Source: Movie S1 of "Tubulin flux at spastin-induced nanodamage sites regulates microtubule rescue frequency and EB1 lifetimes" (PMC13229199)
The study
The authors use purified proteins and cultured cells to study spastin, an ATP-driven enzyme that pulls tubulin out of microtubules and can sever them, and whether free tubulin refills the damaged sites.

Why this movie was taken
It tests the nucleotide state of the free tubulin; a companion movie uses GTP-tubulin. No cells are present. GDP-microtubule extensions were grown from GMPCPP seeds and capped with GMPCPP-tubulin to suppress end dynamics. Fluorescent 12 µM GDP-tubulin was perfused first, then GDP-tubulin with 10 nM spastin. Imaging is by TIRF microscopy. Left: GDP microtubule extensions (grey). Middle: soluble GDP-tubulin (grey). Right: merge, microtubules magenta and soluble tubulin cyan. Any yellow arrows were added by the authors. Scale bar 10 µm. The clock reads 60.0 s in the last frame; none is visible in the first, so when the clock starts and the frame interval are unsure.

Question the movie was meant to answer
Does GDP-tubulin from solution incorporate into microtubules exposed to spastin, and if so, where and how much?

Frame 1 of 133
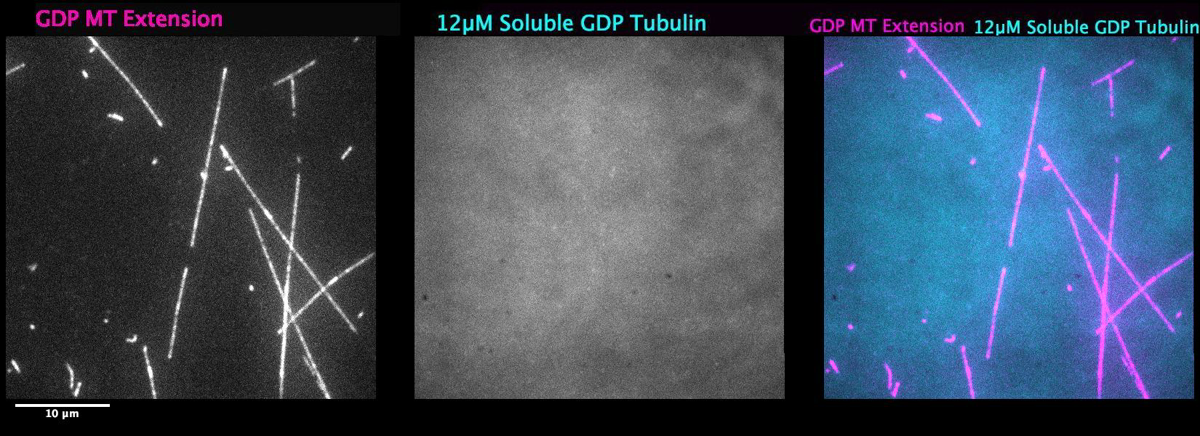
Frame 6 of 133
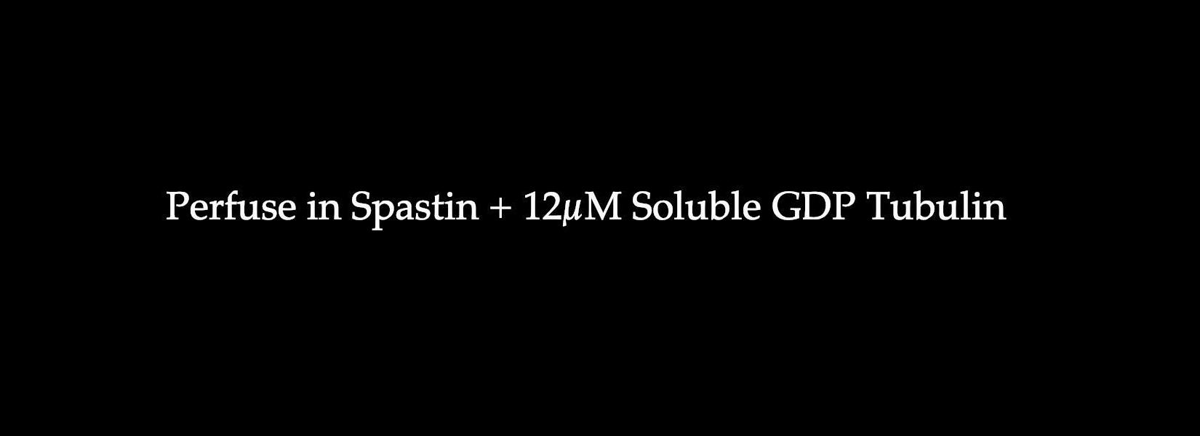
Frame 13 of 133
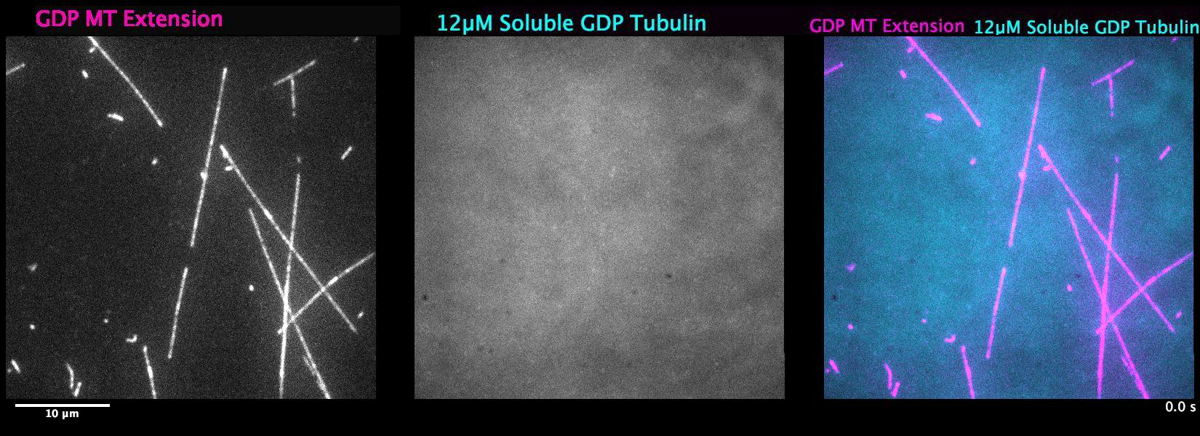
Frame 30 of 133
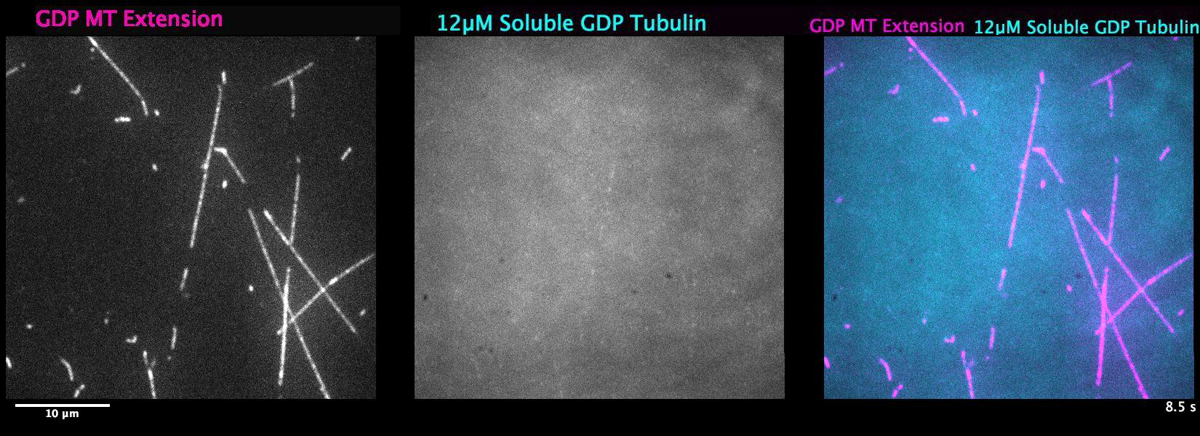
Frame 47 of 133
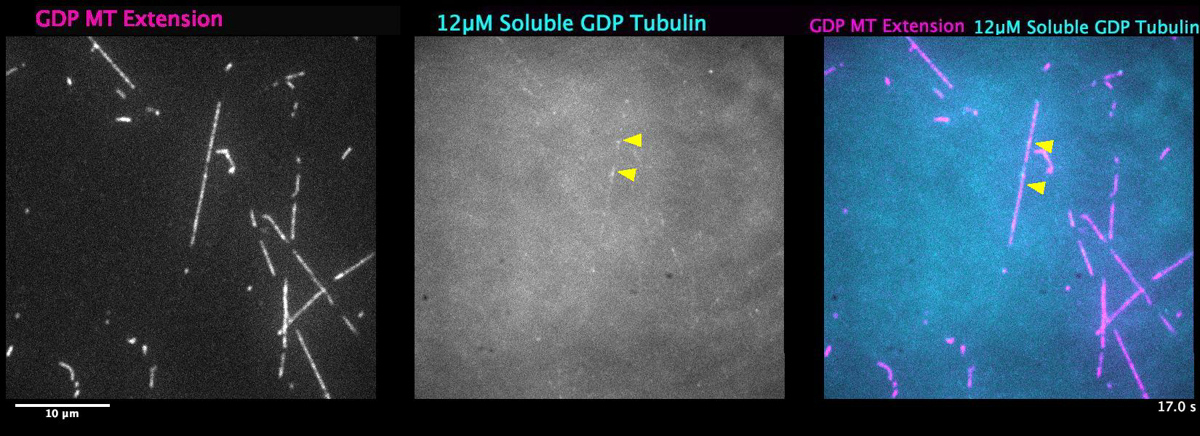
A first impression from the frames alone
Several early cuts fall at or beside microtubule crossings. Frames: the near-vertical microtubule opens just below its crossing with the long diagonal by 1.5 s. The long diagonal later parts at that same crossing by about 14.5 s. The lower diagonal opens next to the bundle it crosses by about 12.5-14.5 s, and the oblique shaft parts between a bright seed and its crossing with the long diagonal. Established: in plant cells a related severing enzyme, katanin, often cuts at crossovers. Inference: a crossing could bend or lift the lattice, offer tubulin tails from two microtubules to one hexamer, or hold spastin locally. Other cuts in the field are away from crossings, and the sample is small.

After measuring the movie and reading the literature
No clear excess of cuts near crossings
In this one field, 6 of 16 spastin cuts on crossing microtubules fell within about one micrometre of a crossing where chance would give about 4, so a preference for crossings is not shown, though the sample is too small to exclude a modest one.

The reader saw early spastin cuts at or beside microtubule crossings and proposed that a crossing bends the lattice or holds the enzyme. The tests that could decide this, a no-spastin control, labelled spastin and many mapped fields, are not available here. The test I could run, cut position against random placement, did not support a preference but has little power.

The cuts are real. The near-vertical microtubule opens between 0.5 and 1.0 s, about 0.7-1 µm below its crossing with the long diagonal. Its upper stump stays near the crossing for some 8 s while the lower one recedes. The long diagonal parts at nearly that point at 11-13 s, but overlap brightness had dropped by 2 s, so it probably broke at a former crossing. The oblique shaft parts 0.7 µm from its crossing, beside a seed; the lower diagonal 0.5 µm from one crossing and about 2 µm from another.

I traced eight shafts and took cuts as local minima in time of signal loss. On the four crossing shafts, 6 of 16 cuts fall within 1.1 µm of a crossing, against 4.2 expected (p 0.22); within 0.5 µm, 1 against 2.1, where the second shaft's light can hide breaks. Four of five radii and the median distance lean towards crossings, none significantly. Shafts that cross nothing are cut about as densely (0.177 against 0.194 per µm). By frame 47 the count is 4 of 11, p 0.29. Enrichment of up to about five-fold cannot be excluded.

In S5, with 16 crossings and half the spastin, lattice beside crossings was lost no faster than elsewhere (13% against 26% by frame 72; difference CI includes zero). This is weak evidence: it measures loss, not cut sites; filaments move; bundles count as crossings; and shaft ends, my check, were not lost earlier than the interior. One long S5 microtubule breaks between crossings and stays joined at one. At one S4 crossing an end came away instead of a cut. S2, S3 and S6 were not scored.

Fig. 1 and Fig. S1 show this experiment as isolated stretches, without cut positions; the passages read in the text and Appendix do not discuss them. The nearest paper opened reviews katanin cutting at crossovers in plant cells. What would be new is only an untested question about purified spastin.

Seen: cuts near crossings in one field. Inferred: chance, with one case of an end pinned at a crossing. Untested: every mechanism.

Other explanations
1. True crossing preference (bent lattice, two sets of tails, trapped spastin): about 20%. For: each of V, D, O and L has a cut within 1.1 µm; rate ratio 1.8; katanin precedent in plants. Against: not distinguishable from chance; S5 trend opposite but unvalidated. Mechanism untested.
2. Crossing pins a retracting end so the gap seems located by it: one clear case (V, 1 of 4 crossing shafts). Inferred.
3. Masking: the second shaft's light hides breaks within about 0.3-0.5 µm. May explain 1 v 2.1 there, and biases against finding true crossing cuts, so it weakens my negative result.
4. Weak lattice or seed boundary: possible for O (seed edge). Against for V: only mildly dim at the cut (133-152 v 119-168 above). Authors say labelled-tubulin signal is uneven and cannot reveal damage (said of their HiLyte647 GMPCPP assay).
5. Flow or tension pulling crossed shafts: shafts move in S4 and S5; cannot be excluded without a no-spastin control.

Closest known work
Nearest opened: PMC10095862 (passages), a review: in plant cells katanin accumulates at crossovers and severs the crossing (overlying) microtubule, with lattice deformation proposed. Same: the idea of crossings as cut sites. Differs: katanin, in cells, with targeting subunit; here purified spastin. Left as new: nothing established; only the untested question whether spastin alone does this. It cites katanin's affinity for damaged lattice and tubulin incorporation at crossovers (Davis 2002, Aumeier 2016, de Forges 2016; not opened).
PMC3521757 (opened, passages): spastin binding; an inactive mutant bundles microtubules in ATP. No passage on cutting at crossings found.
PMC1302079 (Davis 2002) and PMC6510489 (Vemu 2018): tried, not available.
Eight searches gave no paper on spastin preferring crossings among titles and openings seen.

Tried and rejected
Random-placement test at five radii, no correction for testing several or for masking: no significant excess. Cut density, crossing v non-crossing shafts: similar. Early cuts only: 4 of 11, p 0.29. Dim-lattice explanation for V: not supported. Automated near/far loss, S1 and S5: no faster loss near crossings; its end-loss check failed in S5 and was weak in S1, and it was never tried on a known hot spot. S5 was followed only from frame 52, after flow, so cuts before that are missed. I merged duplicate minima by hand (V 7.58 µm; A2 pair); two short shafts at the field's bottom left and top right were not scored. Protection at crossings in S5: not claimed, CI includes zero.

